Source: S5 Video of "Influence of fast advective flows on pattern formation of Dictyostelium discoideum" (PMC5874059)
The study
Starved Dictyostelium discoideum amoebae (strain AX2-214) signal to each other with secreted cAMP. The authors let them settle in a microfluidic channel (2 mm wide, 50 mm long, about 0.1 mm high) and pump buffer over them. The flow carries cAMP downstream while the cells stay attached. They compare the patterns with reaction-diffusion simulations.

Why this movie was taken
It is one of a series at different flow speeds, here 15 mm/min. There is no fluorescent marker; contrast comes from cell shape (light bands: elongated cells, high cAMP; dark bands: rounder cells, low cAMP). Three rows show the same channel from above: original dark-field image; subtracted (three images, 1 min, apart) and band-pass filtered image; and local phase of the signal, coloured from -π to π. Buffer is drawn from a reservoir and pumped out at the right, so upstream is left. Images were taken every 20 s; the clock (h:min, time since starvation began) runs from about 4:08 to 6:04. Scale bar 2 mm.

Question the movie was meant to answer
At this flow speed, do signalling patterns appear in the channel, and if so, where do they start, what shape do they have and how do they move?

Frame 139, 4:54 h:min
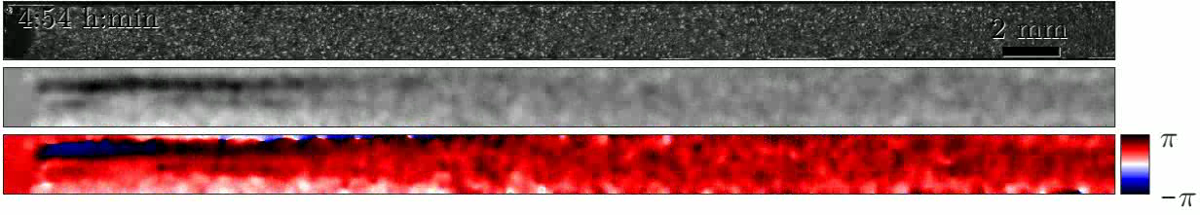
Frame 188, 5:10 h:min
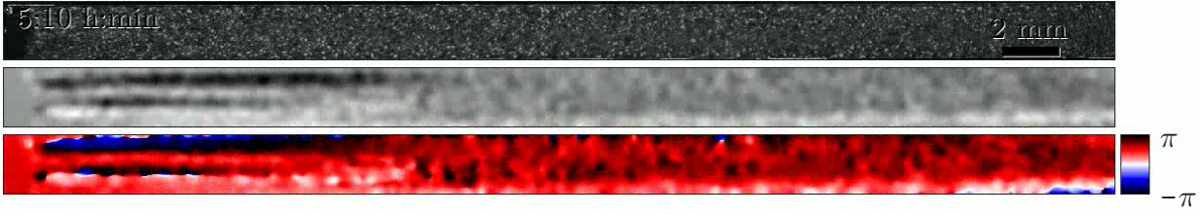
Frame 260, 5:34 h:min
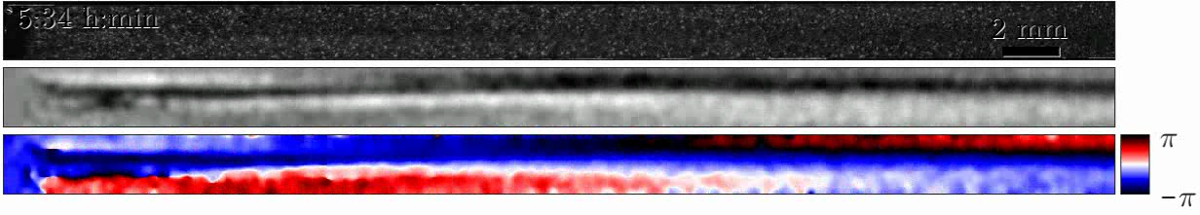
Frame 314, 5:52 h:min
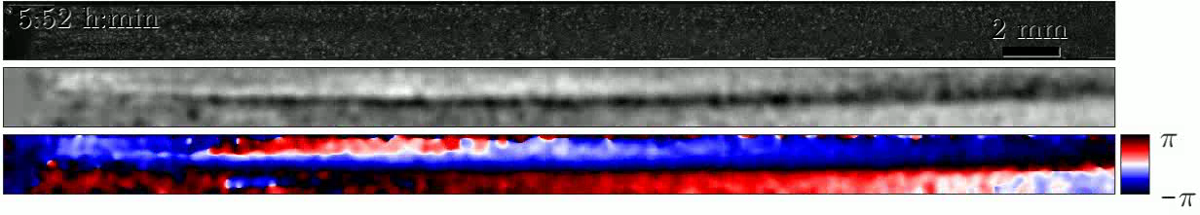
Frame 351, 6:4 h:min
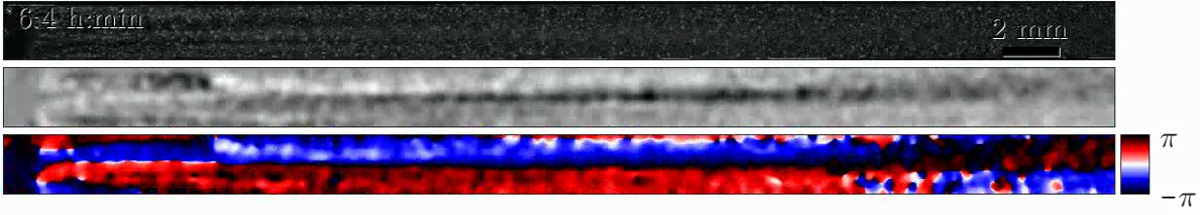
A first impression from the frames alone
A phase break recurs at the same place for at least two cycles, cutting off an inlet block of cells. Seen: the summary treated the shifted origin as a single-cycle event at 6:02, but a sharp step in phase already lies at about the same distance from the inlet at 5:52. A break is also visible there or close by at 5:54, 5:58, 6:01 and 6:04. At 5:54 a dark patch at mid-width ends just short of it, while the downstream dark band lies at the lower wall, so the inlet block is out of step. Established: flow should carry cAMP across such a line within seconds, so a standing break is surprising if the downstream cells are excitable. Inference: the cells just past the line may be refractory when the upstream pulse arrives, as in conduction block, or inlet cells that are starting to stream may secrete too little cAMP. A local density step, an inlet feature or a processing edge would also fix it in place.

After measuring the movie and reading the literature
Late signalling waves split 6 mm from inlet
In one channel of amoebae under fast flow, the signalling waves, which for over an hour and a half had run on unbroken from the inlet region, split late on at a line about 6 mm downstream, and in the last cycle the cells just past that line fired about a minute before the cells upstream; why is untested.

For most of this movie the amoebae behave as the authors describe: a wave starts at the inlet, flow stretches it along the channel, and it drifts sideways. In the upper half, cells 6-9 mm along fire with, or one frame after, those nearer the inlet.

The test that would have made this a general rule came out against it. In S14, another channel at 10 mm/min, waves also break up late, but at the 20 strongest breaks none fired downstream-first; 3 fired upstream-first, 5 together and 12 could not be resolved. The claim is therefore kept to one line in one channel.

There, a sharp light-dark step appears in the upper half 6 mm from the inlet. It is the strongest upper-half column in frames 306-330 and again in 331-351, and is ordinary in frames 201-300. My own subtraction of the unfiltered images finds the same column. The first reader was right about recurrence, but only for two episodes, 5:54-5:56 and 6:01-6:04; 5:52 and 5:58 show no strong step there.

In the last cycle the cells past the line lead the upstream block by three frames, about 60 s; none of 780 earlier comparison pairs did this. The reversal is repeated in the dark-field images after my own band-pass (lag -3, r=0.48), but without background removal only loss of correlation is seen. In the first episode the order is not clearly reversed.

What causes the break is untested. A light patch starts just past the line before the upstream patch brightens, which suggests a local source. Cells past the line would then have fired already, and refractoriness could keep late cAMP from erasing the break (inferred). Conduction block of a leading upstream pulse does not fit. A slower sideways front near the inlet remains a serious rival, because mid and lower upstream patches also trail, and the movie ends within a cycle.

S14 leaves one lead: where its waves break at 6:53-7:33 matches aggregate edges seen later (r=0.20, shifted-control maximum 0.13), while four windows before break-up show no match. The match is modest and strongest when cells may already be moving. S4 shows nothing comparable and S3 is only suggestive.

The paper shows the later cone-shaped domains but describes fast-flow waves as inlet-born and reports no late break (Figs 3-5). The deciding test is longer recordings at 15 mm/min in several channels, with firing order measured at every break.

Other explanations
1. Slower sideways spread of the front near the inlet (less excitable or fewer signalling cells, early streaming), with no new source: about 30%. For: mid and lower upstream patches trail by 1-2 frames from about frame 304. Against: does not easily give a light patch starting just past the line at the upper wall, or one sharp column.

2. General late loss of coherence (weakening waves, onset of movement), with local order set by chance: about 12%. For: S14 sites fell from median zero-lag r 0.92 to 0.35, and random late sites to 0.52. Against: in the main movie control segments downstream stay at r of about 0.9.

3. Artefact or processing: about 8%. Only a weak period near 8 px, edge 9-33 px wide and wandering; break present in raw and filtered strips, so not a Hilbert end effect. But the reversal needs background removal.

4. Conduction block, upstream pulse arriving first and failing: about 3%. Against: downstream leads in the last cycle.

5. Fixed density or channel feature as sole cause: about 2%. A brighter upper patch at x of about 230-235 (z about 2) exists from the start, but no break there for about 100 min.

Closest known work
Nearest opened: PMC5874059 (source paper, main text read). Same: the movie, fast-flow waves, later cone-shaped domains. Differs: waves described as inlet-born; no late break or reversed order. What is left as new: one late standing break with downstream-first firing in one cycle, and in S14 a modest match between late breaks and later aggregate edges.
PMC6408547 (Spontaneous center formation, Sci Rep 2019; opened by keyword, not in full). Same: local centres, at dense spots. Differs: simulation; no imposed-flow result in the passages read.
Abstract only: PMC2699541 (developmental-path model of spirals), PMC10027319 (periodic long-range signalling). Not opened: source refs 35 (streams under water flow) and 15 (lower flow).

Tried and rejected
S14 firing order at the 20 strongest late breaks: 0 downstream-first, 3 upstream-first, 5 simultaneous, 12 unresolved; the claim that S14 repeats the source shift is withdrawn. Random late S14 sites: 0 of 200 downstream-first, 51 upstream-first, 84 simultaneous, 65 unresolved. S14 max/median break ratio late (3.1-3.3) is no higher than in one earlier window (3.1), although the absolute maximum rose from 1.8 to 5.0. S14 break-to-edge match in 280-295 alone is r=0.086, below the control maximum 0.091; in 272-287 it is 0.136 (control maximum 0.084) and in 295-320 it is 0.214 (0.119), so it is strongest when cells may already be moving. Unfiltered lag without background removal: no reversal. In the 3 bands of frames 1-290, 2 of 48 filtered windows had lag <=-2 (none upper). Compression grid, camera tile, scratch and density step: no sufficient cause found. S3 and S4: highest step ratios 3.7 and 3.3, against 5.2 here.

